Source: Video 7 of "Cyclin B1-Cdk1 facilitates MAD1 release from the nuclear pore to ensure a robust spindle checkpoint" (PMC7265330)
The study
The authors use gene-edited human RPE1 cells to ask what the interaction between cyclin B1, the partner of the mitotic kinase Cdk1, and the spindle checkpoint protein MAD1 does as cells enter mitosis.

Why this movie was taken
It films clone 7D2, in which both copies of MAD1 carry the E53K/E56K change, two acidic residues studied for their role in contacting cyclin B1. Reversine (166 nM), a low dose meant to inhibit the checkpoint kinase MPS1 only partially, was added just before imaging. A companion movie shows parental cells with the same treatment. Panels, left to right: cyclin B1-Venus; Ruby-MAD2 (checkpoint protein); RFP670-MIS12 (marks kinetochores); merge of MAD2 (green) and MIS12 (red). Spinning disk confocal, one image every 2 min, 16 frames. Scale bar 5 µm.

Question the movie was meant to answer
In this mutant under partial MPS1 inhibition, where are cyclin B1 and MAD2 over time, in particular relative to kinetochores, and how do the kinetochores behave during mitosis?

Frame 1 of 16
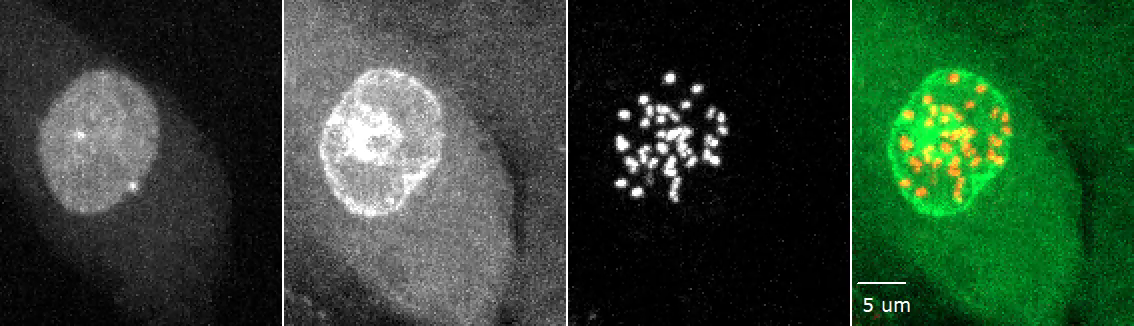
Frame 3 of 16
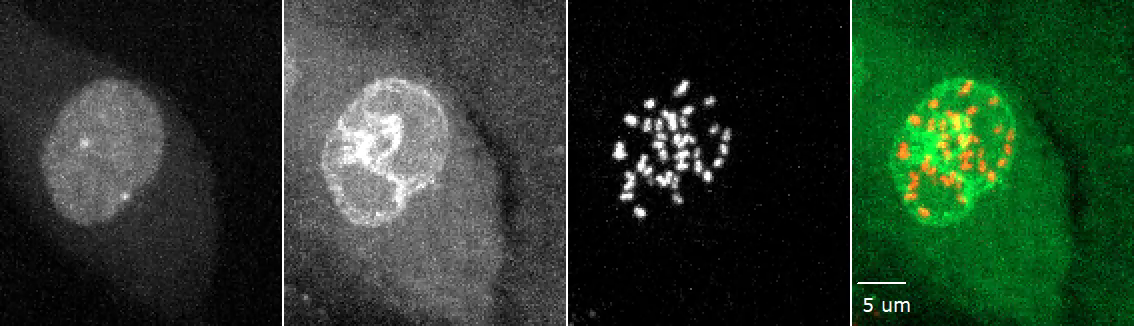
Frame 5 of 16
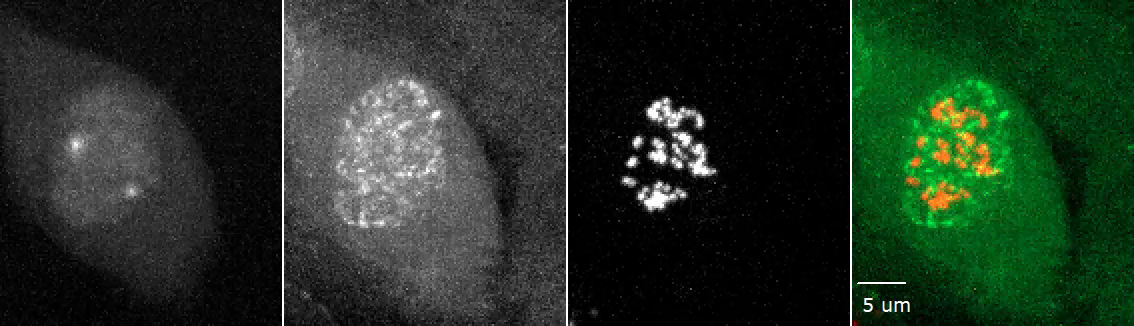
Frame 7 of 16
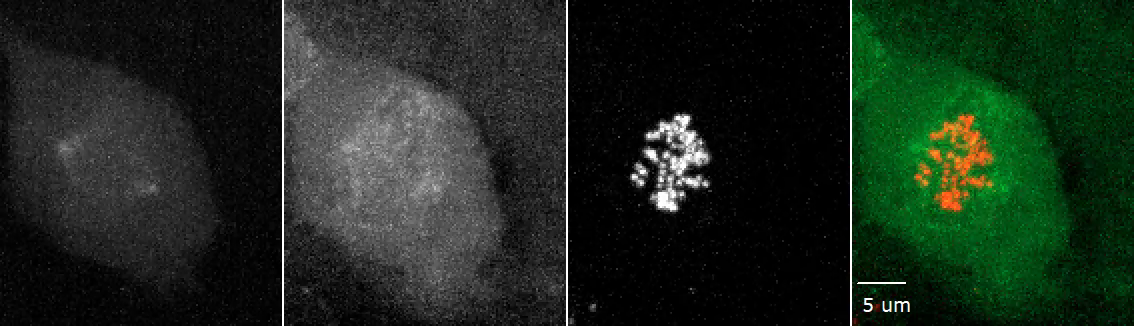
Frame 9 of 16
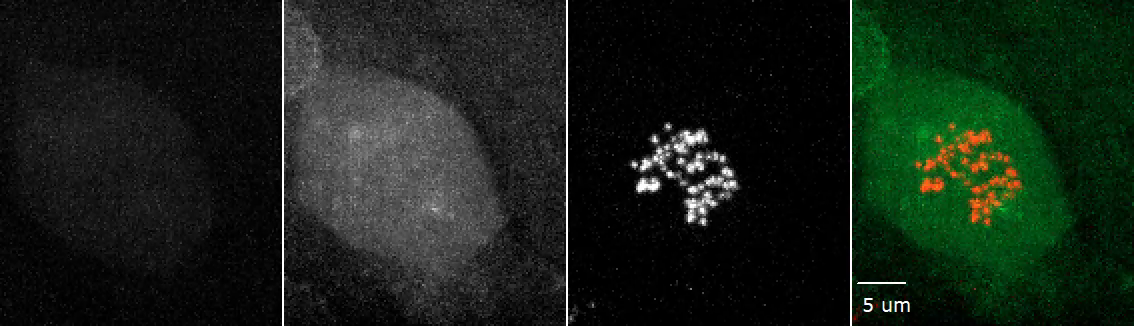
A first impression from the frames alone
Cyclin B1 loss accelerates as the last MAD2-positive nuclear remnants disappear. Seen: MAD2 dots and arcs trace the old nuclear outline in frames 4-6 and are mostly gone by frame 7. Cyclin B1 falls slowly until then (about a tenth per image), drops by about a fifth from frame 6 to 7, then by 40-45% per image. No clear kinetochore MAD2 appears in between. Established: in other human cells MAD1-MAD2 at pores is reported to support checkpoint-complex assembly before kinetochores take over. Inference: MAD1-MAD2 still on pore-derived remnants might provide the only brief brake on APC/C here, lifted as they disperse. The timing rests on one cell and does not show cause; both events could follow rising Cdk1 activity or a fixed delay in APC/C activation.

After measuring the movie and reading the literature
Cyclin B1 falls after nuclear remnants fade
In one mutant cell (1 of 1 that could be tested), cyclin B1 stays level for about six minutes after the nucleus opens and then drops fast, around the time checkpoint protein fades from the old nuclear remnants; the slow early fade is most likely bleaching, and whether one event causes the other is untested.

What is missing comes first. The claim that checkpoint protein on nuclear remnants restrains cyclin B1 destruction needs per-cell timing in many treated mutants, TPR depletion and a checkpoint-null curve. None can be run here: only one treated mutant cell shows both proteins.

In that cell (1 of 1) the break is real. Cyclin B1 signal fades by about a tenth per image to frame 6, by a fifth from frame 6 to 7, then by a third or more, for every mask and background tried. MAD2 on remnants is strong in frame 5, weaker in frame 6 and at noise by frame 7. On the narrow outer rim it is almost gone by frame 6, one image before cyclin B1 breaks. Clear kinetochore MAD2 is absent, although a small excess remains and weak loading cannot be excluded; the parental control is clearly positive in the same test.

The description needs one change. The slow fall is equally fast before the nucleus opens, and the parental cell fades at a similar rate. It is most likely bleaching. Corrected, cyclin B1 is flat through frame 6, about six minutes after breakdown, then drops. The correction is fitted to the cell itself and lacks an independent control.

The cause is untested. One parental cell under the same drug clears remnants with similar kinetics and keeps cyclin B1 for about twenty more minutes. Remnant loss alone is thus not sufficient, but that cell has kinetochore MAD2, so it cannot test the proposed backup role. The untreated mutant could not be used, because kinetochore MAD2 contaminates the remnant score.

The source paper already shows the main kinetics: in Fig. 4D treated mutants keep cyclin B1 for a few minutes and then degrade it, which the authors read as a checkpoint that starts and is not maintained. Fig. 6C,D shows MAD1 retained with TPR. Their pore-targeting experiment links earlier release to longer arrest, which leans against remnants as an effective brake without excluding it. Other work opened reports pore-dependent inhibitor before mitosis, with TPR dispensable later. My searches found no paper aligning remnant loss with cyclin B1 loss, but coverage was limited to open papers.

I judge the coincidence ordinary: both events follow nuclear breakdown by a few minutes, and cyclin B1 falls when kinetochores do not take over. All that is new beyond the paper is a coincidence in one cell. A remnant brake remains possible at just under one in ten.

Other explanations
1) Remnant-bound MAD1-MAD2 is the last brake (about 10%). For: remnant loss (frames 5-7) slightly precedes cyclin B1 loss (6-7 onward), in 1 cell; MAD1 stays with TPR in treated mutants (Fig. 6C,D); pore MAD1 is reported to make inhibitor in interphase. Against, indirectly: retention goes with a weaker checkpoint, and putting cyclin B1 at pores releases MAD2 earlier and lengthens arrest (Fig. 7D); TPR is reported not to affect CDC20-MAD2 later in mitosis. None of this excludes it.
2) Inhibitor made before NEBD decays, or APC/C activation has a fixed delay (about 22%). For: needs no signalling by remnants after NEBD. Not separable from the best explanation with these movies.
3) The break is a bleaching, mask or display artefact (about 3%). Against: stable to five masks and four floors. Bleaching does explain the slow phase.

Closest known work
Nearest: PMC7265330 (source, opened). Same: cells, drug, cyclin B1 kinetics, MAD1 retained with TPR. Left as new: only the coincidence in one cell.
PMC5253641 (opened, passages): TPR supports CDC20-MAD2 in prophase but not in prometaphase/metaphase; TPR knockdown lowers cyclin B1 by NEBD; cites rapid cyclin B1 loss after NEBD in MAD1-null cells. Differs: no remnants.
PMC6195577 (opened, passages): interphase inhibitor can delay mitotic exit under reversine when its disassembly is blocked. Differs: no remnants or their timing.
PMC7298293 (opened, passages): cyclin B1 scaffolds MAD1 at the kinetochore corona. Differs: later stage.
PMC6446853: search abstract only. Rodriguez-Bravo 2014 (PMC3947552) and Cunha-Silva 2020: known only through citations, not opened.

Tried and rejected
Kinetochore mask in a check merged kinetochores; replaced by peak sampling with shifted null and Video 6 as positive control. A corner background sat above the final cell level; floors were varied instead. A check used Video 6's last frame as floor and exaggerated its late loss; superseded by checks. Nucleus-sized masks show an extra 19-22% drop at frame 3-4 from nuclear leakage, so cell-sized masks are used. Video 2's rim score was rejected because kinetochore MAD2 contaminates it. Measurements against a simple reading: the narrow rim is almost at noise in frame 6 while cyclin B1 is still flat; mutant kinetochores keep a small MAD2 excess in frames 7-10, and Video 6 gives a similar 2-level excess late when no spots are clear, so it may be bleed-through. Rim/cytoplasm scores rise after frame 10 because noise grows as the cell fades.

